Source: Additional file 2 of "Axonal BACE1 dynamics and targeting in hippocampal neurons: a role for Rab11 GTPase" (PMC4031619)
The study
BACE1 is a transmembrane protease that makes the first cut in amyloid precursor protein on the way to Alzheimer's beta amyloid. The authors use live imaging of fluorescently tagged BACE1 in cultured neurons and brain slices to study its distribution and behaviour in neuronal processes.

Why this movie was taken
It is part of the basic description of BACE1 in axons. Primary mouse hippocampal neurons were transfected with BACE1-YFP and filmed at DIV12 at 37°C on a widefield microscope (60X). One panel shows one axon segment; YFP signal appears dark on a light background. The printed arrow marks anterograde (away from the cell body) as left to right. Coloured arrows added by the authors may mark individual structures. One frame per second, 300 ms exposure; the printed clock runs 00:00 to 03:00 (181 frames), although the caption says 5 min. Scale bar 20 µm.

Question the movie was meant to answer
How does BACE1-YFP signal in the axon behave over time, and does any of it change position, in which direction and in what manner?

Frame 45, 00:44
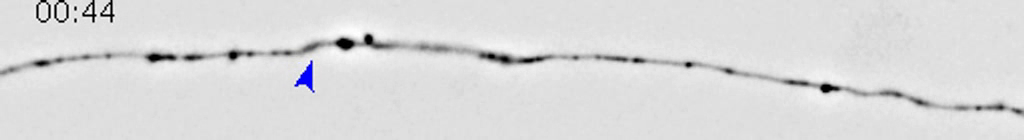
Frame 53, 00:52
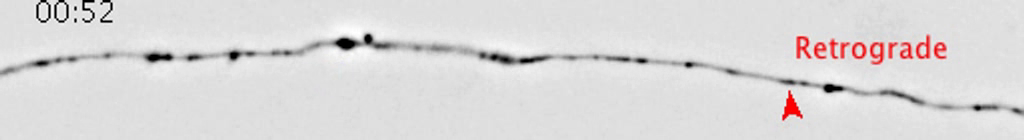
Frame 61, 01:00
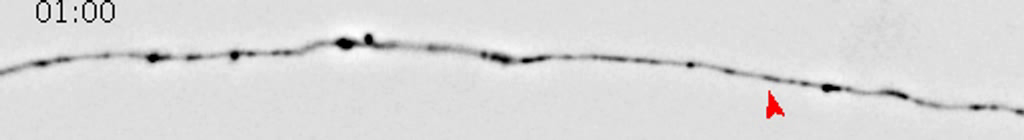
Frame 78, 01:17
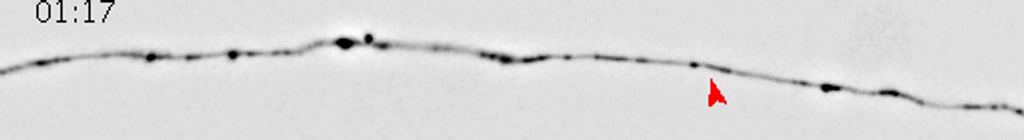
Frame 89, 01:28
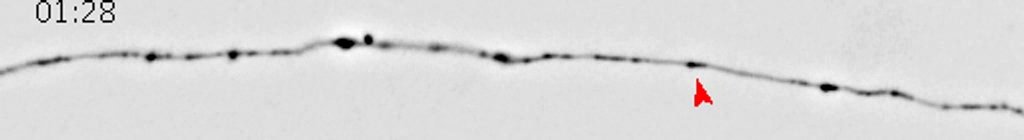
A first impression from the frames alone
A strong BACE1 site forms, lasts roughly 90 s and disperses, partly in both directions. Seen: this stretch holds only weak signal at 00:00. It strengthens from about 00:46 and is a strong elongated cluster by 00:56. It remains strong to about 02:13, then fades to weak signal by about 02:39. The notes record signal leaving it distally and somaward around 01:21-01:28, somaward around 01:54-02:05, and anterograde from about 02:14. The notes follow the departures but do not explain how the site arose. Inference: some clusters could be temporary meeting or sorting points where carriers collect for a minute or two, rather than permanent boutons. Focus change is less likely because neighbouring axon stays sharp, but arrivals were not tracked individually.

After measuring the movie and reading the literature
Slow carriers pause together, then move on
In this one axon, the bright BACE1 spot that appears for about a minute and a half forms when slow-moving signal arrives from the far side and stops, and it shrinks as signal leaves in two loads towards the cell body, a pause that the paper's own figure already shows.

This is one site in one axon, and no marker identifies what the site is. Within that limit, the pixels confirm the first reader's event and explain its rise. Integrated signal doubles, from about 12,800 to a peak near 26,000 at 80 s, stays above half-rise for about 80 s in all and returns to about 14,300. Focus does not explain the rise, because remote axon does not change with it.

The cluster is made by arrival. In the kymograph a slow band comes from the distal side at about 0.13 µm/s, rests near 65 s and leaves towards the cell body from about 80 s. A second band follows, and a second load leaves somaward near 114-128 s. The signal balances in all three main changes: on arrival the site gains 7,543 and the distal flank loses 7,046; in the two departures the site loses about 5,500 and the proximal flank gains about 7,500. Thus 1 of 1 main arrival is distal and 2 of 2 main departures are somaward.

Several measurements limit this. The early gain before 25 s, the refill at 89-111 s and the fall after 144 s do not balance with the flanks; the last coincides with a 3.8% whole-axon dimming. The anticorrelation of site and flanks is ordinary, ranking 22nd of 180 windows, and the size of the change ranks 70th. This is what transport does along the whole axon, so nothing marks the site as special. The distal departure near 01:21 starts about 3 µm beyond the site. The anterograde departure near 02:13 is weak and was followed only by eye.

A temporary stop for carriers is therefore supported; sorting or exchange is untested. A resident spot and a small side spur are seen there, but whether it is a presynaptic site is inference. In S3, one of three movies opened, a departure and return balance beside a synaptophysin spot, but the arrival does not, and the direction is uncertain because Figure 4D mirrors the movie. The other two cannot test it.

The source paper already shows the event: Figure 4C, right, marks this load arriving, resting and leaving at 00:54-01:29, Figure 4A plots the kymograph, and the text says carriers often pause at stationary sites. Shared pause sites with mean pauses near 107 s were reported for synaptic vesicle precursors in 2011. Only the measured balance and dwell at this one stop are added.

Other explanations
1. Focus or brightness change, ~3% for the rise: remote axon does not brighten and the gain equals the distal loss. It contributes to the late fade through a 3.8% whole-axon step at frame 144-145.
2. Compaction and spreading of one local pool, ~8%: for it, the near-constant local total (variance ratio 0.26), which meets much of the reader's own refutation test. Against it, signal enters on the distal side and leaves on the proximal side in order.
3. A sorting or exchange hub on top of pausing, ~8%: several bands meet and a weak anterograde track emerges, but passing and merging cannot be told apart.
4. A bouton forming and dissolving, <5%: resident signal is present before and after.
5. A second neurite or branch contributing, ~5%: the spur fits, but the bands follow the main axon.

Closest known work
Nearest: PMC4031619 (source, opened), which draws this event and states the pausing. Left over: the balance of signal and the ~80 s dwell at one site.
PMC3103415 (opened): synaptic vesicle and piccolo-bassoon carriers pause at shared sites, several at once or in sequence, mean STV pause ~107 s. Same behaviour and time scale; different cargo, younger axons.
PMC9718525 (opened): NPY organelles slow and pause at synapses in vivo; different cargo.
PMC3512030 (opened): synaptophysin puncta recur at one site for ~8 min; slower, other cell type.
PMC5132087 (opened): KIF1A and bidirectional BACE1 movement; the passages returned describe no transient clusters.

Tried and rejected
Focus (remote-axon sharpness and intensity); drift (bright-spot centroids move <=2-3 px over 3 min); duplicate frames (none); bleaching (slow, ~10-15%; the normalised trace keeps the peak); saturation (minor at the site, heavy at boutons). Correlation with flanks as proof of a special site: rejected by the 180-window comparison. Ridge tracking of departure 2 locked onto the resident spot, and an edge tracker gave no steady edge; its direction rests on the kymographs and the proximal gain. Automatic tracking of the weak anterograde track failed, so its speed is by eye.

